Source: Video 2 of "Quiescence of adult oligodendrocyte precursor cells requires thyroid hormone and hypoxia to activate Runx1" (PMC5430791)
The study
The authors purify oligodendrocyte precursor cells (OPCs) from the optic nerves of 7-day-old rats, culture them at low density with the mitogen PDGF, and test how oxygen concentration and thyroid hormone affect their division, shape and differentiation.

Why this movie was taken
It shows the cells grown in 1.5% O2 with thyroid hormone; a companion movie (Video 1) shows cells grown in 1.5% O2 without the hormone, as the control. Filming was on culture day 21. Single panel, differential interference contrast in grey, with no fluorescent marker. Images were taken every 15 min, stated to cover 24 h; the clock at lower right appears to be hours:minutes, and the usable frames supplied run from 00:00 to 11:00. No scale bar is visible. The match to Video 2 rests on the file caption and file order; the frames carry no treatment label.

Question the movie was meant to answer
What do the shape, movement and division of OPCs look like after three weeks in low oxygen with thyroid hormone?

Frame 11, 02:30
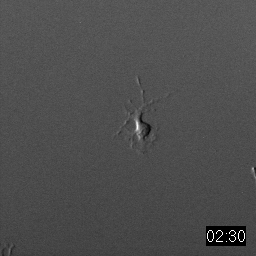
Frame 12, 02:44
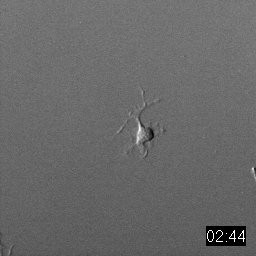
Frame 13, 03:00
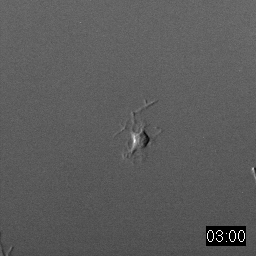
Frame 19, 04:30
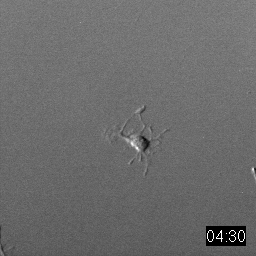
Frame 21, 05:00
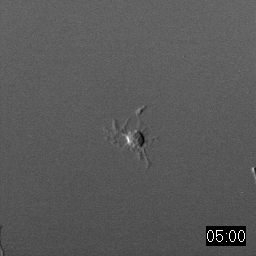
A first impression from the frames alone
The soma retraces its own outbound path in reverse. Seen: the two main runs lie on nearly the same line. The soma travels toward its underside from about 02:00 to 03:44, dwells, then from 07:00 to 07:45 passes back over the same ground. By eye its sideways offset from the outbound path is only a fraction of a soma length, and it diverges after that. The notes report the reversal and small net displacement, but not that the path is the same. Inference: the return may be guided by something left on the outbound leg, such as an anchored rear process acting as a rail, residual adhesions, or matrix deposited or cleared by the cell. A random walk could retrace once by chance. If real, solitary precursors would search by shuttling along self-made tracks, which would explain low net displacement without low speed.

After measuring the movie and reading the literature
A cell backs up along its own arm
A lone brain-support precursor cell moves about two cell-widths, pauses, and then goes back over roughly one cell-width of the same ground behind an arm on that side; this is most likely ordinary reversal, and nothing shows that it follows a trail.

What was not tested comes first. Whether an arm, a matrix footprint or nothing guided the return cannot be decided from an unmarked DIC movie of one cell. Cutting the arm and marking adhesions or matrix were impossible here.

What is seen: in 1 of 1 cell, once in 24 h, the soma runs 38 px (frames 9-16), rests, and runs 40 px back (frames 28-34). The field does not drift. Where the runs overlap they differ by about 2 px rms, near tracking error; the soma is about 22 px wide. The first reader was right about that stretch but wrote too broadly. The fast overlap is about one soma width, the deepest part was left by a sideways detour, and from frame 33 the soma is on new ground. One of two automatic settings does not recover the event.

An arm on the old side is visible during the rest, though my tip measurement used a fixed window. At frame 28 this side carries one arm reaching up-right, and the soma at frames 29-33 stays within 1.3-3.2 px of it. Frame 33 is 2 px from that arm but 11 px from the old path, which favours the arm. The support is thin: arms traced at frames 17-27 predict the return no better than the old path does and miss frame 33 by 5-10 px. The arm is remodelled, not an unchanged rail.

Chance remains open: 3-7% of simulated persistent walks retrace within 3 px, and this case was chosen after viewing.

Across four movies, 3 of 9 usable cells reverse by the main rule: this one, 1 of 4 in the no-hormone movie, 0 of 2 after mitogen withdrawal and 1 of 2 in serum. The stricter-tolerance setting leaves 2 of 9. Overlap offsets are small in each, but that is partly built into any sharp reversal. A reversal is thus not restricted to hormone-treated cells; rates cannot be compared. The wider claim, that shuttling explains low displacement without low speed, fails for this cell.

The source paper says only that multi-process cells are less motile; Figures 2, 3 and 7 and the supplement passages show no paths. Reversal with the trailing tail becoming the leading process is published for Schwann cells, and footprint-guided path retrieval for MDCK cells. What is left is one measured partial overlap in an OPC: most likely ordinary reversal (about 65%), chance next (about 22%), footprint about 10%.

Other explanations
1) Chance overlap of an unguided persistent walk: ~22%. Of 300 simulated walks per setting, 8, 18 and 22 had an antiparallel pair within 3 px (3-7%; 9-18% of walks that had any antiparallel pair). Rotating the return leg: 2.8% of directions do as well, 19% within 3 px. The case was chosen after viewing. Not excluded. 2) Footprint or residual adhesion guidance: ~10%. Old path fits frames 29-32 as well as the arm does; against it, the soma leaves old ground at 33. No matrix or adhesion marker, so untested; dishes were coated with PDL/fibronectin. 3) Drift or tracking artefact: <3%; fixed features do not move. 4) Hormone-specific behaviour: not supported; a reversal is seen without hormone in 1 of 4 cells, but 1 versus 4 cells cannot compare rates.

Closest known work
Nearest: PMC3522601 (opened): single cultured Schwann cells change direction spontaneously through shape change (Fig 3E); the soma reverses with the trailing tail becoming the new leading process (control 12.5% of 16). Same: isolated glia, arm swap, reversed soma movement. Differs: cell type; path overlap not measured in the passages read. PMC8257581 (opened): MDCK cells retrieve their path through deposited fibronectin/laminin footprints on micropatterns; differs in cell type and has the conditioned-substrate test lacking here. PMC3648797 (opened): OPC soma moves in jumps after frontal swelling; no reversal in the passages read. PMC5498622 (abstract only): myosin II polarity in olfactory ensheathing cells. Left as new: only a measured partial overlap in one OPC.

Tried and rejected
Contrast-energy tracking alone was pulled to the bright DIC edge; a shear-integrated tracker was added. The first Video 3 left-cell track gave false reversal-like legs because it lost the cell; a retrack with a wider search gave no reversal. Video 4 tracks b (from about frame 19) and d (from about frame 37) jumped to another cell or a fixed object and were discarded. Small offsets in automatically found reversals are weak evidence, since a return leg that starts at the turning point at >=135 degrees must begin on the old path. Shuttling as the reason for low displacement without low speed is rejected for this cell: one event in 24 h, and the median step falls from 3.4 to 2.1 px per frame. A fixed rail is rejected. Literature searches on OPC motility and reversal gave no direct match.

